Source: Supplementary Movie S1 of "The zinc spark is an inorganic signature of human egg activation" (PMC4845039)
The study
The authors use live fluorescence imaging to follow calcium inside, and zinc outside, single human eggs and immature oocytes given artificial activating treatments (no sperm), and test what zinc does at this step. The cells were donated material unsuitable for clinical use.

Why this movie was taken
It records one mature human egg, arrested at metaphase of meiosis II (participant Pt008), treated with 20 µM Ca-ionomycin, an ionophore that carries calcium into the cell. The egg was preloaded with Fluo-4-AM (reports intracellular calcium) and sits in Ca-free medium containing 50 µM FluoZin-3 (reports extracellular zinc). Both dyes are imaged together with 488 nm excitation on a confocal with an open pinhole, so they are told apart by position: inside the cell versus around its perimeter. Colours are a look-up table for fluorescence intensity, not separate channels. Single panel. Ionophore was added at the opposite end of the drop and imaging began immediately; one frame every 2 s, printed clock 00:00 to 01:38 (min:s). No scale bar visible.

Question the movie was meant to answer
Do intracellular calcium and extracellular zinc signals change after ionophore addition, and if so when and where?

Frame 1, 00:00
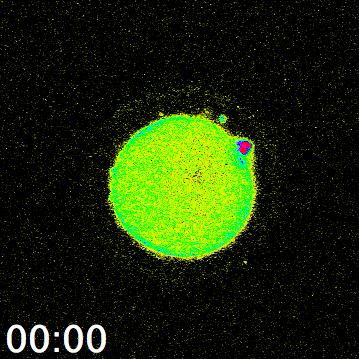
This human egg is paused at metaphase of meiosis II, held there, as known mainly from mouse work, by high CDK1 activity and by EMI2, a zinc-binding inhibitor of the anaphase-promoting complex. Sperm normally break this arrest by delivering PLCζ, which makes IP3 and opens calcium channels in the endoplasmic reticulum. Calcium then drives cortical granule exocytosis and, through CaMKII, EMI2 destruction. In mouse and macaque eggs the calcium rise is also followed by zinc release, in mouse from vesicles beneath the plasma membrane. Here calcium-loaded ionomycin replaces the sperm. In mouse eggs in calcium-free medium this form still delivers its own bolus of calcium, unlike calcium-free ionomycin, which only empties internal stores (PMC4796984). Any rise may therefore mix delivered and stored calcium. The test is whether zinc then leaves the cell, and how soon.

At this moment the egg appears to be at rest. Fluo-4 is low and fairly even through the cytoplasm, slightly stronger under the membrane, with no local wave. FluoZin-3 around the perimeter is barely above the background, so little free zinc is detectable outside. The small bulge on the egg's margin is probably the first polar body, which would fit a metaphase II egg. Its very strong signal may mean high calcium from poor membrane integrity, or simply concentrated dye; single-wavelength Fluo-4 intensity cannot separate these.

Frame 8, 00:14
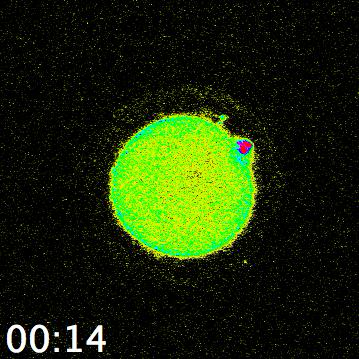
The egg is just beginning to respond 14 s after ionophore addition. Fluo-4 has risen slightly in the cortex on one side next to the probable polar body, by roughly a tenth of its resting value and clearly beyond the scatter of the preceding frames. The rest of the cortex and the centre remain at rest, so calcium is starting locally rather than throughout the cell. FluoZin-3 around the perimeter is unchanged. The faint halo set off from the egg was there from the first frame, probably marking the zona pellucida, and its steadiness argues against zinc release so far.

The likeliest reason for the quiet 12 s or so before this is delivery: ionomycin was added at the far end of the drop and must be carried there by mixing and diffusion, then partition into the membranes, before it can move calcium. The lag therefore says little about the egg's own response time. The probable polar body's strong signal is still steady, so it is a standing feature rather than an early response. Those first seconds provide a stable baseline for both ions.

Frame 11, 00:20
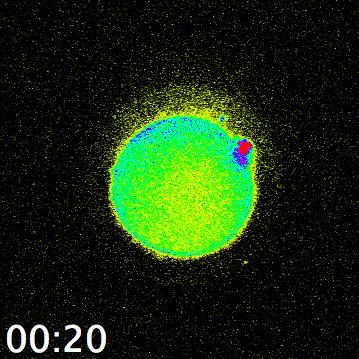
The egg's response has taken hold: calcium is rising in the cortex on one side, and zinc now appears outside that same side. Fluo-4 has strengthened under the membrane there since about 00:14, most along cortex about a sixth of the circumference away from the probable polar body, then spread inward. The centre is only starting to rise and the opposite pole is still at rest. This gradient probably reflects ionomycin reaching that side first, bringing its bound calcium and discharging nearby endoplasmic reticulum, perhaps amplified by calcium-induced release through IP3 receptors.

FluoZin-3 rises only slightly at 00:18, then by 00:20 forms a diffuse cloud from the responding surface across the zona region. The first detectable calcium leads the first detectable zinc by about 4 s, on the same side, which fits calcium-triggered exocytosis of zinc-loaded cortical vesicles, though the vesicles themselves are not seen. Out-of-focus Fluo-4 light or ionophore-carried zinc could contribute.

The polar body is responding too: its saturated core has roughly doubled in area since 00:14 and the signal at its base is growing.

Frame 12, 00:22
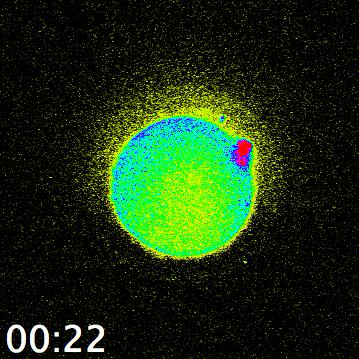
The egg's calcium response is spreading around the cortex and inward, and the zinc cloud is growing with it. Fluo-4 strengthens under the membrane on the side that responded first, then extends along both flanks, while the centre rises more weakly and the far pole has barely begun to change. A rise graded across the egg is what ionomycin arriving from one side, delivering calcium and discharging nearby stores, would probably produce. Regenerative release through IP3 receptors could still contribute, and the cortex was already slightly stronger at rest.

FluoZin-3 is now denser against the responding surface and reaches farther out and down both flanks, with little change beyond the far pole. A cloud densest at the membrane fits continuing zinc release, with the zinc diffusing away. It is brightest beside the polar body, perhaps because zinc collects in the perivitelline space there. The close match to the calcium pattern supports calcium-triggered release, but does not exclude out-of-focus Fluo-4 light near the rim.

Strong signal now fills the polar body's base too, extending its earlier rise.

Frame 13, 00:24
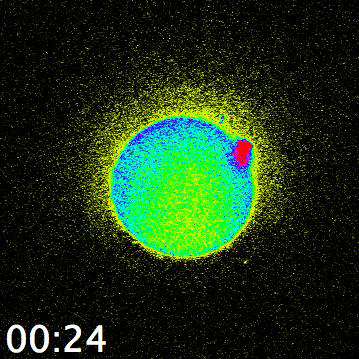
The egg's calcium is still climbing from the side that responded first, with the rise moving down both flanks and deeper into the cytoplasm. Fluo-4 is strongest just under the membrane there, and the central low-signal zone is shrinking toward the far pole, where the cortex is now faintly rising too. About 10 s after onset the rise is still graded, with no sharp front, which fits ionomycin progressively reaching more membrane. Regenerative release through IP3 receptors may add to it.

Zinc is spreading outward: the FluoZin-3 cloud reaches farther into the medium and thickens along both flanks, while the far pole has gained almost none. It grades away from the surface as expected for diffusing zinc. Out-of-focus Fluo-4 light now looks less likely as its main source, because the much brighter polar body had no comparable cloud at rest and is not the cloud's centre now.

Much of the polar body's base has joined its core at the top of the display scale, so further rises there can hardly be read.

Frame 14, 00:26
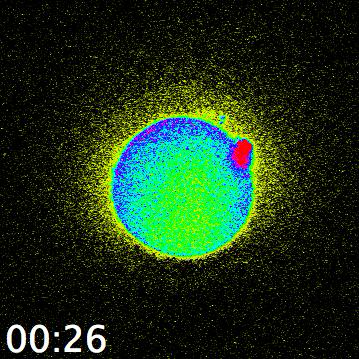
The egg's calcium and zinc signals are starting to part on the side that responded first. Fluo-4 is still climbing under the membrane there, most strongly along a stretch of cortex away from the polar body. The rise now reaches further down both flanks as a continuous band that thins toward the far pole, and the central cytoplasm is climbing steadily from a lower level. Ionomycin is therefore probably still bringing calcium in and emptying stores, with the rise crossing the cytoplasm without a sharp front.

Outside that same side, FluoZin-3 looks slightly thinner than 2 s ago, while the cloud thickens beside both flanks, where calcium rose later. This would fit a brief burst of zinc release that follows calcium around the cortex, with earlier zinc diffusing away faster than it is replaced, perhaps because the local releasable pool is running down. One frame is slim evidence, but if the thinning continues, out-of-focus Fluo-4 light cannot explain the cloud, since calcium beneath it is still rising.

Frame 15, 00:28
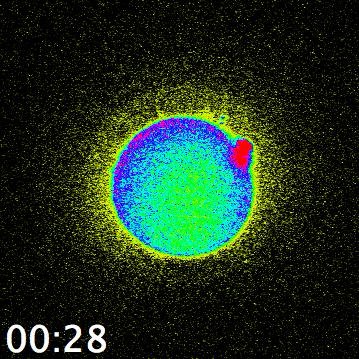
The egg's cortex is now clearly rising in calcium all the way round. The far pole has been gaining since about 00:22 to 00:24, some 8 to 10 s after the first side, and Fluo-4 now stands out in a thin rim under the membrane there. The central cytoplasm is still dimmer than the cortex, but it began to rise before the far pole did, so calcium is sweeping across the whole egg from the first side rather than circling the cortex before filling the middle. For a typical human egg about 110 µm across, that sweep is near 10 µm/s, with the cortex slightly ahead. This fits ionomycin arriving from one side, though calcium spreading through the cytoplasm could contribute. With an open pinhole, cortex above and below the focal plane may add to the central signal. The high-calcium band on the first side is stronger and deeper, so supply there probably still exceeds clearance.

FluoZin-3 is beginning to rise beyond the far pole as well, and the cloud is fuller along the flank away from the polar body. Outside the first side it has thinned a little more, despite rising calcium beneath. This supports a brief zinc burst following calcium across the egg, and weakens out-of-focus Fluo-4 light as the cloud's source.

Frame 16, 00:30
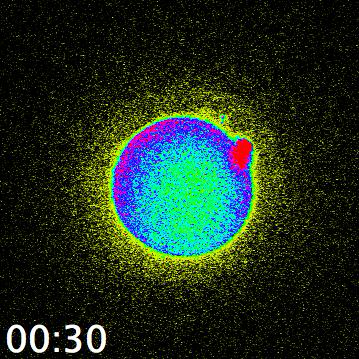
The egg is now releasing zinc from its far pole, completing the spread around the cell about 10 to 12 s after zinc appeared on the first side. FluoZin-3 beyond that pole has thickened from a trace into a clear cloud, densest against the surface. It follows the first calcium rise in the cortex there by about 4 to 6 s, close to the lag at the start, which supports local calcium-triggered release. Zinc diffusing around from the flanks probably adds some.

Outside the upstream part of the flank away from the polar body, the cloud has begun to thin while Fluo-4 beneath it keeps rising, repeating the sequence on the first side. Each stretch of cortex therefore seems to give a brief burst, though dilution and release cannot be separated here.

Calcium itself is still climbing: the high-Fluo-4 band is deeper and extends further down that flank, and the dimmer central cytoplasm is shrinking, so delivery and store release together probably still outpace clearance.

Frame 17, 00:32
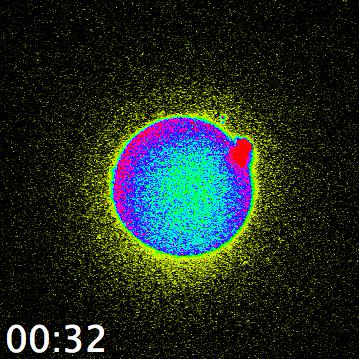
The egg's zinc release is now out of step around its surface: the cloud is strongest beyond the far pole, which responded last, and weakest outside the side that responded first. FluoZin-3 has grown denser and reaches farther from the far pole, while it keeps thinning on the first side and along the flank away from the polar body. Fluo-4 shows a different ranking, since cortical calcium is still lowest at the far pole and highest along the first side and the adjoining flank away from the polar body. Extracellular zinc therefore does not track the calcium level beneath it; release probably follows the local rise in calcium and then runs down as ready vesicles are spent. A slow current in the drop carrying zinc toward the far pole could add to this asymmetry.

Calcium is still climbing throughout the egg. The high-Fluo-4 band is stronger and wider on the first side, it is extending along the cortex on both sides of the polar body, and the far-pole rim has thickened. The centre is dimmer but still rising.

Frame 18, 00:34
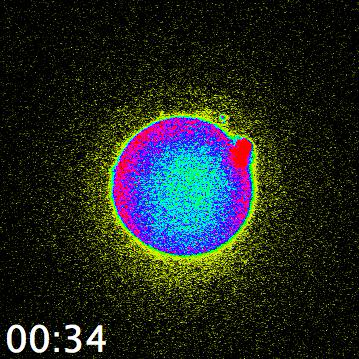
The egg's zinc burst now seems to be past its peak at the far pole too, about 4 to 6 s after zinc first rose there. The FluoZin-3 cloud beyond that pole is slightly thinner near the surface and more spread out, and it has also thinned along the flank away from the polar body. Even the last cortex to respond is therefore probably releasing zinc more slowly than diffusion dilutes it. A current still carrying zinc toward this pole would not easily explain thinning there, though one frame is limited evidence. The narrow rim that persists against the membrane may be partly blurred Fluo-4 light.

Calcium keeps rising beneath the fading cloud. The high-Fluo-4 band has deepened on the first side and lengthened down both flanks, including below the polar body, and the far-pole cortex has strengthened. The low-calcium centre is shrinking from all sides, so ionomycin delivery and store release probably still supply calcium faster than pumps can clear it, even as zinc release wanes.

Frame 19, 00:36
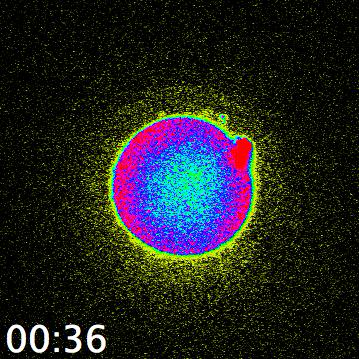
The egg's cortical calcium is evening out around the cell, as the later-responding cortex catches up with the first side. Fluo-4 has strengthened most along the flank below the polar body, on the lower part of the opposite flank and at the far pole, so the high-calcium band now nearly encircles the cytoplasm. The first side gained little over these 2 s. Release and clearance there may be coming into balance, although Fluo-4 is near the top of the display scale and a small rise could be missed. The centre still lags but keeps filling from the edges, which fits continued inward spread.

The FluoZin-3 cloud beyond the far pole has thinned again near the surface and is more diffuse. This second step supports the burst there being past its peak. Because calcium beneath it is still rising, high calcium alone does not seem to sustain zinc release; probably the ready vesicles are running out while released zinc disperses.

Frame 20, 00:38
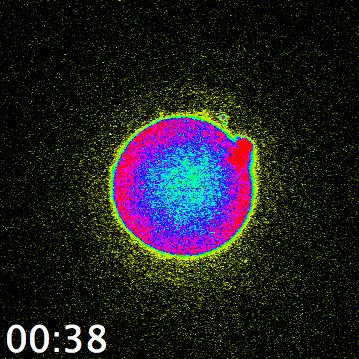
The egg's cortical calcium now forms a nearly complete high ring, with the far pole and the flank below the polar body gaining most over these 2 s. Fluo-4 has strengthened and deepened there. The first side changes only about as much as frames normally scatter, so supply and clearance there still look close to balance, at a lower level than the flanks. Calcium is probably still being delivered or released in the cortex that responded later.

The centre gained much less. This fits calcium being held down in the deep cytoplasm by buffers and by uptake into organelles, with ionomycin also reaching deep membranes late. Since an open pinhole adds light from cortex above and below the centre, the true difference may be larger than it looks.

FluoZin-3 beyond the far pole has thinned for a third step, leaving a sparse cloud and a narrow rim. Zinc is falling there just as the calcium beneath rises clearly, which is further evidence for a brief burst, with dilution now outpacing release.

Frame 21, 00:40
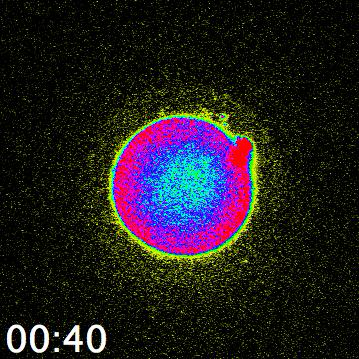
The egg's calcium gradient has changed from side-to-side to edge-to-centre: the cortex at the far pole now roughly matches the side that responded first. Fluo-4 gained most at the far pole and on the adjoining flank below the polar body, where the high band is stronger and deeper. Ionomycin has therefore probably reached the whole surface, and the early delay at the far pole reflects late arrival more than a smaller capacity to respond there.

The centre gained a little, and the lowest calcium now lies near the middle rather than toward the far pole. Since the centre began to rise before the far-pole cortex, its low level looks less like late arrival than a smaller response: buffers and organelle uptake probably hold calcium down there, or the deep cytoplasm has fewer releasable stores. The same zone was dimmer at rest, so uneven dye may contribute.

FluoZin-3 beyond the far pole is sparser again, and the thin cloud outside the first side is also fading slowly. No second zinc burst accompanies the continuing calcium rise, as expected if zinc release is largely spent.

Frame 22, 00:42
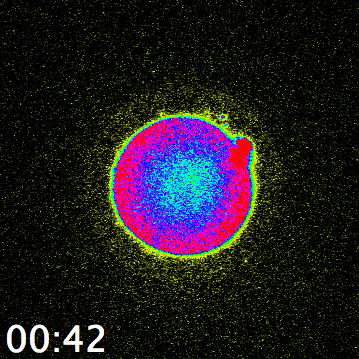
The egg's calcium rise is slowing and becoming less even around the cortex: the later-responding regions are still gaining, while the first side has stopped rising. Fluo-4 strengthened modestly at the far pole and along the adjoining flank below the polar body, but is level under the membrane on the first side, as it has been for several frames. This suggests that clearance by pumps and mitochondria now matches supply there. If a fall follows, it should come first where the rise came first, because calcium-free medium can replace little beyond what ionomycin itself carries in.

The low-calcium centre has drawn in slightly on its far-pole side, so the cytoplasm there is still gaining along with its cortex.

FluoZin-3 beyond the far pole is a little sparser again, and the thin cloud outside the first side is nearly unchanged. Released zinc is probably just dispersing, with no sign of renewed release.

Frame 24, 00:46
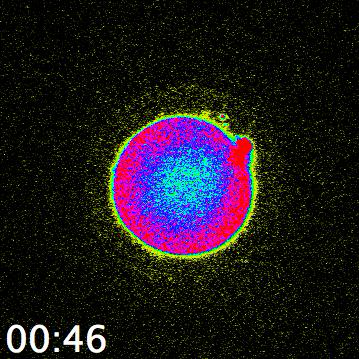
The egg's calcium rise has largely levelled off about 32 s after it began, with supply and clearance now close to balance. Fluo-4 stays high around the cortex and strongest along the flank below the polar body. The first side remains level, at a lower plateau than the flanks, with no decline yet.

The low-calcium centre has stopped filling too, at a level well below the cortex. Cytoplasmic buffers, pumps and mitochondria probably now remove calcium about as fast as it arrives. The medium holds little calcium to replace losses, so the plateau probably depends on whatever ionomycin still carries in and on what the stores have left.

FluoZin-3 has thinned further beyond the far pole and both flanks, while a faint shell persists over the first side, probably around the zona. Sustained calcium without renewed zinc again fits a brief, largely spent burst. The shell lies where the resting halo was but is somewhat brighter, so some released zinc probably lingers there.

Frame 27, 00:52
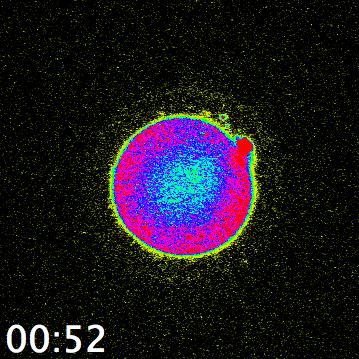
The egg's calcium has begun a slow decline, so removal now exceeds supply. Fluo-4 starts to weaken on the first side from about 00:48, roughly 34 s after the rise began, and by now the flank away from the polar body is weaker too. The strongest band, below the polar body, is narrower and patchier, while the far pole has barely changed. The first cortex to rise is thus the first to fall. The polar body's base has dropped back from the top of the scale, while its core remains saturated.

The low-calcium centre stays level as the edge falls, and the cytoplasm between them may still be gaining slightly, so some calcium is probably being redistributed inward. The loss is too general for that alone, and emptying stores, mitochondrial uptake and export by membrane pumps probably account for most of it. Dye bleaching seems less likely given the steady resting baseline and the regional order.

FluoZin-3 is slightly sparser around the egg, with the faint shell persisting over the first side. Residual zinc is probably still dispersing, without a second burst.

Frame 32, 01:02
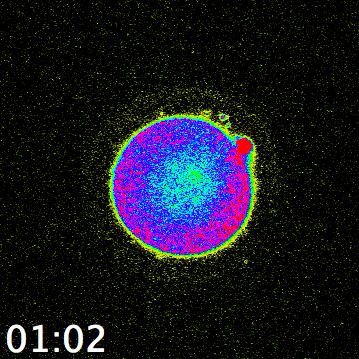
The egg's calcium is now falling steadily, and the first side to respond is losing it soonest. Over these 10 s Fluo-4 weakens throughout the cortex without a sharp front. It drops most clearly on the first side and along the flank away from the polar body, while the later-responding flank below the polar body stays highest. Recovery thus roughly follows the order of the rise, as expected if each region takes up its calcium and empties its stores in turn, then clears them. This uneven loss also argues against simple dye bleaching. Besides pumps and mitochondria, ionomycin itself may now carry calcium out into the calcium-free medium.

The low-calcium centre widens and dims slightly, so cortical calcium is being removed rather than just spreading inward. The polar body's base keeps falling, although its core remains off scale.

FluoZin-3 is slightly sparser beyond the far pole, while the faint shell persists over the first side. No second zinc burst appears.

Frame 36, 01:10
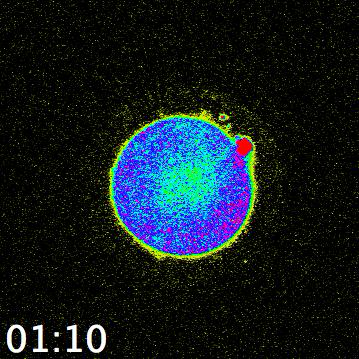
The egg is now clearing calcium throughout the cytoplasm, and in most regions the fall is faster than over the previous 10 s. Fluo-4 drops step by step around the whole cortex, with the flanks and far pole now falling faster than the first side, which was already lower. The first side remains lowest, and the low-calcium centre now opens out almost to the membrane there, beside the polar body. The flank below the polar body and the adjoining far-pole cortex stay highest, but their strongest band has broken into patches, so they are following the same course with a delay.

The centre dims as the edge falls, so calcium is not simply evening out between them. Probably the stores and the ionomycin have little left to supply, leaving pumps, mitochondria and perhaps outward transport by ionomycin largely unopposed. Gradual dye leakage could contribute, but would not readily explain the regional order.

The polar body's base keeps falling beneath its saturated core. FluoZin-3 remains a sparse shell, clearest over the first side, with no renewed release.

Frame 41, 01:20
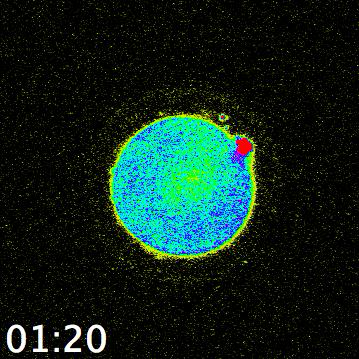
The egg is still clearing calcium everywhere, and the differences between regions are fading as it does so. Fluo-4 falls steadily through the cytoplasm, with no sweeping front. The last strong patches, on the flank below the polar body and the adjoining far-pole cortex, are gone by about 01:18, though that side remains slightly higher. The first side is now almost as low as the centre beside the polar body, so recovery still follows the order of the rise.

The centre keeps dimming while the edge falls towards it, so calcium is being removed from both. Ionomycin probably keeps the endoplasmic reticulum leaky and limits refilling, which would favour mitochondrial uptake and loss across the plasma membrane into calcium-free medium. Dye leakage remains possible.

The polar body's base continues to fall but stays well above the egg's cytoplasm. FluoZin-3 remains a sparse shell, so no second zinc burst accompanies calcium's return towards rest.

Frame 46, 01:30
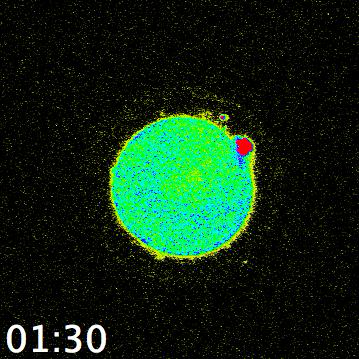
The egg's calcium transient is in its late phase, with clearance now nearly uniform through the cytoplasm and slowing. Fluo-4 falls clearly everywhere until about 01:26, then by smaller steps. The flank below the polar body loses slightly more than the rest, so the remaining regional delay is narrowing. The low zone in the middle and toward the first side dims further, so calcium is still being removed, not just spreading inward. Slower loss is expected as the gradient driving uptake and export shrinks, though the display scale makes rates hard to compare.

No second calcium rise has begun about 76 s after onset. Sperm-activated mammalian eggs, by contrast, show repeated transients for hours through PLCζ; ionomycin makes no IP3 and probably leaves stores depleted and unable to refill.

The polar body's base has shrunk to a thin strip, but its core has stopped recovering: the saturated area is still about four times its resting size and steady while the egg falls. Concentrated dye alone would not readily explain that, so this fragment probably clears calcium poorly, or binds dye or zinc. FluoZin-3 remains a faint shell over the first side, without renewed zinc release.

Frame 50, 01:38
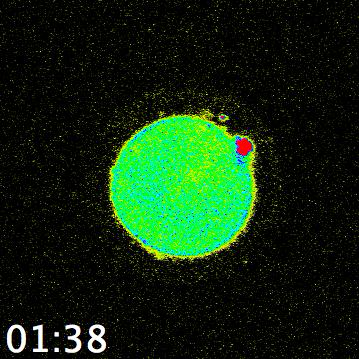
The egg is still clearing calcium as the recording ends, about 84 s after the rise began. Fluo-4 falls in small steps through the whole cytoplasm. The lowest zone, in the middle and toward the first side, widens slightly, while the far-pole cortex and lower flanks remain marginally higher. Removal therefore still exceeds any leak from the stores, and the regional delay is small. The egg has not quite returned to rest, most noticeably in its centre. No second rise appears, though this recording is too short to exclude later ones.

FluoZin-3 is nearly unchanged. The faint shell set off from the surface, clearest over the first side, now has the same position and strength as the halo before treatment, which fits a standing signal in or around the zona rather than fresh release or lasting zinc storage there.

Overall, one prolonged calcium transient accompanied one brief zinc burst, which began about 4 s after calcium and started to fade while calcium was still rising. That order fits calcium-triggered vesicle release, but does not prove it. Whether this egg left metaphase II cannot be judged here.

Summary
A metaphase II egg holds calcium in its endoplasmic reticulum and, in other mammals, zinc in vesicles beneath the plasma membrane. Calcium-loaded ionomycin replaced the sperm here; in mouse eggs this form brings in its own calcium even in calcium-free medium (PMC4796984), so the rise probably mixes delivered and stored calcium. The egg stayed at rest until about 00:12, probably while ionophore crossed the drop. Fluo-4 then rose in the cortex on one side from 00:14, and FluoZin-3 rose outside that side by 00:18–00:20. Calcium swept across the egg, reaching the centre by 00:18–00:20 and the far pole by 00:22–00:24, and zinc followed there by 00:28–00:30. The zinc cloud thinned from 00:26 on the first side and from 00:34 at the far pole, while calcium beneath was still rising. Calcium levelled off from 00:34 on the first side and 00:42–00:46 elsewhere, then declined from 00:48–00:52, earliest where it had first risen. By 01:38 it was still falling, slightly above rest. The egg therefore made one calcium transient and one brief zinc burst, probably calcium-triggered exocytosis.

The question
Yes, both signals change, and for this egg the movie answers when and where clearly. Calcium rises first in the cortex on one side (00:14–00:16), is rising all round by 00:24 and reaches only a lower plateau in the centre. Zinc appears outside the first side at 00:18–00:20, spreads along the flanks (00:20–00:28), reaches the far pole at 00:28–00:30 and has mostly dispersed by 00:52. Locally, first zinc follows first calcium by about 4 to 6 s. Cause is answered only partly. Both dyes share one channel, so light at the rim is ambiguous. However, the cloud fades during rising calcium, and the paper's zinc-only movie shows the same travelling, fading cloud around two metaphase II eggs whose cytoplasm stays dark, so blurred Fluo-4 cannot be its main source. This is one egg without an untreated control, and vesicles and meiotic exit are not visible.

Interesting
First, zinc release fades while calcium is still climbing. A small ready pool of vesicles, or a trigger sensitive to the rate of rise, could explain this. I am fairly confident of the timing, less of the cause. A second calcium pulse by IP3 uncaging, with labelled vesicles, would test whether the pool is spent.

Second, the centre never matches the cortex, although it starts rising before the far-pole cortex. Late arrival is therefore a poor explanation. Organelle uptake or sparse deep stores could hold calcium down, but the same zone was already dimmer at rest, so uneven dye or optics may contribute. Confidence is moderate. A ratiometric dye with a closed pinhole, plus an endoplasmic reticulum label, would separate these.

Third, the polar body's core and a small body beside the egg end stronger than they began, while the egg recovers; the core's saturated area stays about four times its resting size. They may be fragments that clear calcium poorly, or they may bind dye or zinc. Confidence in the cause is low, since they are tiny and focus could shift. Spectrally separate dyes, a viability stain and a zinc chelator would test this.

